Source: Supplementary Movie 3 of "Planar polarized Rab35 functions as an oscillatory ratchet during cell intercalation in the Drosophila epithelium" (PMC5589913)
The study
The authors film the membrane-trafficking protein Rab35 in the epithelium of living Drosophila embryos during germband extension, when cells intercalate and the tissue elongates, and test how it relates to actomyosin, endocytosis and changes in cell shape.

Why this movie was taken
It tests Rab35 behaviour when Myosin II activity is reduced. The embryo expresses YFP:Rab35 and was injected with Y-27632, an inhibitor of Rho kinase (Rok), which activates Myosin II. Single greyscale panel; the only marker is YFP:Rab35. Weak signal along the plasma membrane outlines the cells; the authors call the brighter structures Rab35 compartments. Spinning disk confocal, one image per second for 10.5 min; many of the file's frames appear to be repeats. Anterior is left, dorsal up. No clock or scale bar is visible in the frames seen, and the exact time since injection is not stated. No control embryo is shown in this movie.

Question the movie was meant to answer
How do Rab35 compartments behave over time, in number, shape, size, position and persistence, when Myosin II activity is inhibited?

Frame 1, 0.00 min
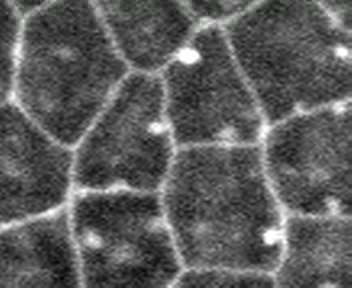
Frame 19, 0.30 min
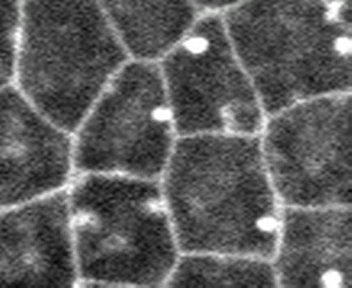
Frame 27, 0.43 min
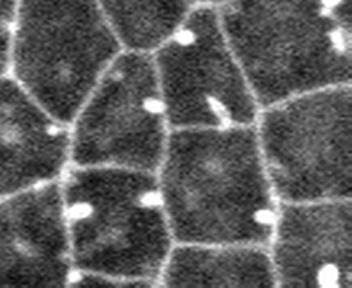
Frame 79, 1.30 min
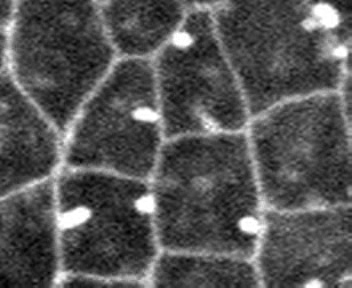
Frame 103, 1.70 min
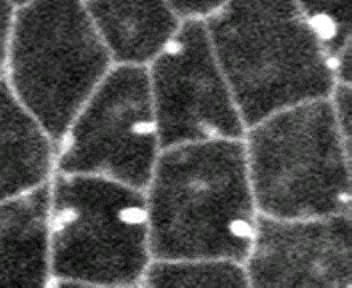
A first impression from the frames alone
One membrane site empties and reloads with Rab35 repeatedly over about 10 minutes under the Rok inhibitor. Frames: the compartment is bright at 0.30 and 0.43 min, nearly absent at 0.90, back by 1.30, a faint rod at 3.07, full at 3.30-3.83, haze at 4.17-4.50, a thin arm at 5.07, dense at 5.40-6.63, a small punctum at 7.20-7.87, and a rod again from 8.40, always near the same junctional base. Inference: the membrane fold or a local cue outlasts its Rab35, so lifetimes scored by Rab35 brightness may count reloads as separate compartments. If Myosin II is low, the cycle may not need contractile pulses. Other drivers, such as phosphoinositide, GEF/GAP or actin cycles, are untested. Some abrupt steps coincide with probable plane shifts, but several losses and gains are local.

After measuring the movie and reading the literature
Membrane tube probably leaves focus, not emptied
In one fly embryo treated with a Rho kinase inhibitor, a Rab35-marked membrane tube seems to vanish and return twice at one spot; in the clearer case a blurred copy of the tube stays behind, so it more likely tipped out of the imaging plane than lost and regained Rab35.

What could not be tested comes first: there are no z-stacks and no second marker, so movement out of the plane is inferred, and everything below concerns one site in one embryo.

Rab35 marks open infoldings of the plasma membrane; with Rho kinase inhibited the paper says they no longer terminate. The first reader saw one infolding empty and refill repeatedly and proposed that the fold outlasts its Rab35.

The compartment keeps one base in 11 of 11 intervals. It nearly disappears only twice, at about 0.83-1.17 and 4.0-4.85 min. The other 'cycles' are brief dips, size changes or a second piece joining; at 7.2-7.8 min the punctum is small but very bright.

The first gap is shared. A tube in the neighbouring cell fades and returns with it, around whole-field steps at 1.20 and 1.33 min. A shift of the imaging plane is likeliest, though shrinkage towards the base followed by regrowth is not excluded.

The second gap is mostly local. No whole-field step marks its start or end, and two neighbours dip only briefly. Yet the site is not empty. In 4 of 4 time windows a haze keeps the tube's shape (correlation 0.95-0.97; flipped control 0.43-0.63) and is wider than the same tube would be if only dimmed (18.5-20.5 against 14.0-16.5 px). It drifts to the position where the bright tube returns, and the return flickers within seconds. A tube pivoting out of the plane fits best.

Several measurements go against this. Across four compartments only 6 of 26 gap edges fall at whole-field steps: more than chance (2.4, p = 0.022) but a minority. A compartment dimmed by a known plane step became narrower, not wider. The loaded signal is saturated.

The authors knew of the problem: lifetimes were measured by hand partly because of z movement. Figure 5b appears, by eye, to show this compartment on both sides of the second gap. Supplementary Figure 4g includes a class in which Rab35 is lost first, labelled uncoating, so Rab35 leaving a membrane that persists is not a new idea; repeated loading of one site is not plotted.

Same-place reappearance exceeds chance without inhibitor too (253 of 715 against 43 and 124), but the count cannot tell refilling from flicker. I put real reloading at about one in ten. A z-stack with dextran or PLC-PH, which enter these folds, would settle it.

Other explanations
(a) Rab35 loss and reloading on a lasting fold (first reader), about 10%. For: gap 2 mostly local, base persists, and the paper scores a class 'Rab35 fluorescence lost first (uncoating)', 30% (Supp. Fig. 4g). Against: the haze is Rab35 signal, broader than pure dimming predicts in 4 of 4 windows, and continuous with the returning rod; flicker within 2-4 s.
(b) True retraction or termination, then new growth at the same base, about 15%. For: in gap 1 area shrinks towards the base over about 20 s; same-place reappearance also in control; most edges are off the steps. Against: a neighbour-cell rod fades in step in gap 1; the rod-shaped haze in gap 2.
(c) Bleaching, display scaling or repeated frames, about 1%: signal recovers, neighbours do not share the long gap 2, no duplicate kept frames.
(d) Unrelated compartments arriving by chance, about 4%: base constant and haze links before and after. From about 9.3 min a second piece joins from above, so late changes are partly fusion or movement.

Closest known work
Nearest opened: PMC5589913 (source). Same: same compartment, non-termination without Myosin II, z movement acknowledged, an uncoating class in Supp. Fig. 4g. Left as new: only that this example compartment is invisible in plane for about 45-55 s between published stills. PMC3753550 (opened, passages): tubular invaginations in Drosophila epithelium as platforms for Rab5 endosome formation; different stage and marker, no reloading found in the passages. PMC10445802 (opened, passages): Rab35/Rab39 recycling in syncytial embryos; no site reloading in the passages. PMC10397319 (abstract only): PI(4,5)P2 recruits Rab35 to migrasome sites. PMC2731173 (abstract only): clathrin plaques versus pits; analogy.

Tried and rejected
A whole-field bright-signal trace was confounded by compartments entering and leaving, so neighbours were traced singly; the lowest leaves the frame after 4.5 min. Peak intensity rejected as a loading measure (saturation). Blob-reappearance counts cannot separate refilling from flicker. Width calibration on a known plane step came out the other way; a dimming simulation was added and supports blur. My earlier statement that neighbours are unchanged at the start of gap 2 was too strong: two of them dip briefly. Searches for a later Rab35/Sbf paper found no open copy.

